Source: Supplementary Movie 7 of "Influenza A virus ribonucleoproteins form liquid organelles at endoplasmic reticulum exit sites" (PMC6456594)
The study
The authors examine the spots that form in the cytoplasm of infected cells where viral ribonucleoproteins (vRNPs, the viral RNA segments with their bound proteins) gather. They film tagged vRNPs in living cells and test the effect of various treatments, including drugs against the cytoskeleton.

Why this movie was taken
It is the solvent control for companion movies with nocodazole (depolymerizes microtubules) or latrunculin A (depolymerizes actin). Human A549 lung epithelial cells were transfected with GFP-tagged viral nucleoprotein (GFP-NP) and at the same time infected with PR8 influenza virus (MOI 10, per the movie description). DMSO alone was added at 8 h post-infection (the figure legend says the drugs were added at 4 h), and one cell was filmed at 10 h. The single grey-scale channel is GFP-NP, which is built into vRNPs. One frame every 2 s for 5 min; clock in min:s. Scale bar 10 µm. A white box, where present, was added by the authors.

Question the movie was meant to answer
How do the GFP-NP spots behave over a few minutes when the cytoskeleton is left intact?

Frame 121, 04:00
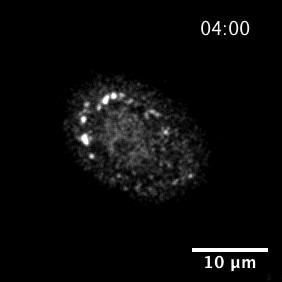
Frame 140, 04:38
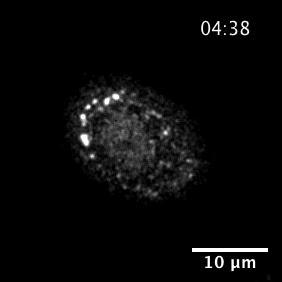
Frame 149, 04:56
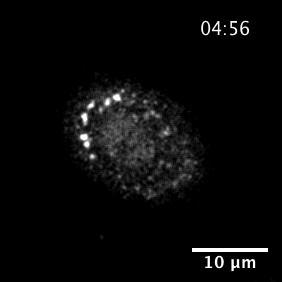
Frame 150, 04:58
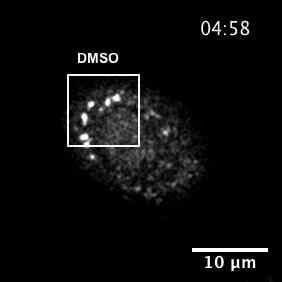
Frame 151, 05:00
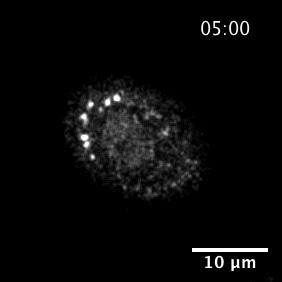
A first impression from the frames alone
A vRNP cluster buds from one spot, slides about 1 µm along the arc, bypasses a nearer dim spot and joins another patch. A lobe grows on the elongated chain bead from about 04:14, is a separate bead by about 04:30, advances at roughly 0.09 µm/s, bridges the patch at 04:42, passes through a curved form and is one compact body by 04:56. Seen in frames: a continuous path, and no visible merging with the closer dim chain-end spot. Known: microtubule-borne vRNP runs are much faster in other cells, so this pace needs another explanation, such as short motor runs with pauses, motion of the underlying membrane, or pulling. Selective joining, if real, would suggest that not all neighbouring spots can fuse or that they lie on different supports. The mechanism is inference.

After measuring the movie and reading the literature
Flu-genome droplet splits, slides, joins a neighbour
In one influenza-infected cell, a small piece left one cluster of viral genome particles, slid about one micrometre in some 12 seconds and joined a neighbouring cluster, which is the kind of splitting and merging the source paper already describes; the idea that it chose its partner is not supported.

Influenza's genome segments gather in the cytoplasm in droplet-like clusters. The first reader saw one cluster shed a piece that slid along the cell's bright arc, passed a nearer dim spot and joined another patch, and asked whether the pace and the partner meant something new. This is one event in one cell, and nothing in the movie labels what could have carried the piece.

The event is there. A lobe appears on the parent at 04:14, is a separate bead by 04:30, and reaches the patch at 04:42 after about 0.93 µm in 12 s; the free bead moves at 0.09 µm/s. The joined body is elongated or curved, then compact at 04:58, two frames before the movie ends. The kymograph is one unbroken track, opposite to the neighbours' slow drift.

Signal moves with it. The parent side falls about 24% and the patch side roughly doubles at all eight settings tried. The balance is only approximate: the gain exceeds the loss, the sum is 7% up and later 8% down, the dim spot fades 22% and the lower large spot brightens 13%. Other exchange or small focus changes therefore occur, and saturation limits the parent's values.

Selective joining is not supported. The dim spot was nearer at departure (about 1 versus 1.6 µm), but the bead never came closer than about 0.96 µm to it. One passage without contact cannot show refusal.

The mechanism is untested. Fast tracks number 10 of 58 here, 0 of 19 in one nocodazole cell and 5 of 46 in one latrunculin cell, which fits the authors' statement that nocodazole, not latrunculin, reduces fission and fusion. But my automated split/merge count was zero in both drug cells and missed this very split, so it does not back that contrast. Others find vRNP movement only weakly affected by nocodazole and Rab11A slowed by infection, so the modest pace needs no special cause.

The source paper describes this class of event: fission, fusion over short and long distances, rounding, and sliding on or with ER. Fig. 2g shows this cell at 3:58 and 4:58, either side of the event, with arrows on another split. Later work adds hopping on microtubules and ER-supported fission and fusion, and rounding in about 6 s.

Verdict: a clear single example of reported behaviour. New is only its track, speed and approximate signal transfer.

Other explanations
1) Pre-existing cluster moving into focus beside the parent (about 12%). For: single plane, unequal loss and gain, dim spot fading 22%. Against: lobe is attached for about 14 s and the parent side drops about 24%. 2) Drift or rotation: rejected. 3) Selective joining, the dim spot being unable to fuse (about 5%). For: it was nearer at departure. Against: closest approach about 0.96 µm, so no contact was refused; n = 1 passage. 4) Overlap in projection without true fusion (about 15%). Against: bridge, curve and compact body; but compact form is seen only in the last 2 frames, so persistence is untested. 5) Undirected motion alone (about 10%): little reversal in 12 s and the fastest 10-s run in the movie, but it is one track picked after the fact.

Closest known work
Nearest: PMC6456594 (source, opened): same cell, same class of event; left as new is only the track, speed and approximate signal transfer of one event. PMC10695400 (opened, passages): inclusions/Rab11a hop on and off microtubules, slide on ER, ER-supported fission and fusion, nocodazole impairs motion; population MSD, not one event. PMC10154025 (opened, passages): inclusions fuse and divide; rounding from aspect 2 to 1 takes 5.8±1.94 s, faster than the up to 16 s here. PMC6946661 (opened, passages): Rab11A foci split from and merge into stalled foci; infection slows Rab11A; vRNP motion is only weakly nocodazole-sensitive, which counts against a simple microtubule-only reading. PMC10088059 (opened, passages): ER tubules mark RNP-granule fission sites, non-viral. PMC3120830 (search abstract only): rapid, intermittent vRNP motion on microtubules.

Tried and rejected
Drift and repeated frames: do not explain the motion. My first tracked-boundary sum changed its dividing line between periods, which made the balance look better (about 4%); with fixed lines it is 7% up, then 8% down. Backtracking before frame 134 locks onto the parent and cannot date separation. Automated split/merge counting missed this split and gave zero in latrunculin, so it is not used as a drug test; nocodazole frames every 20 s show little rearrangement but some brightness changes. Cross-drug speed is one cell each with different noise. Selectivity: not supported.

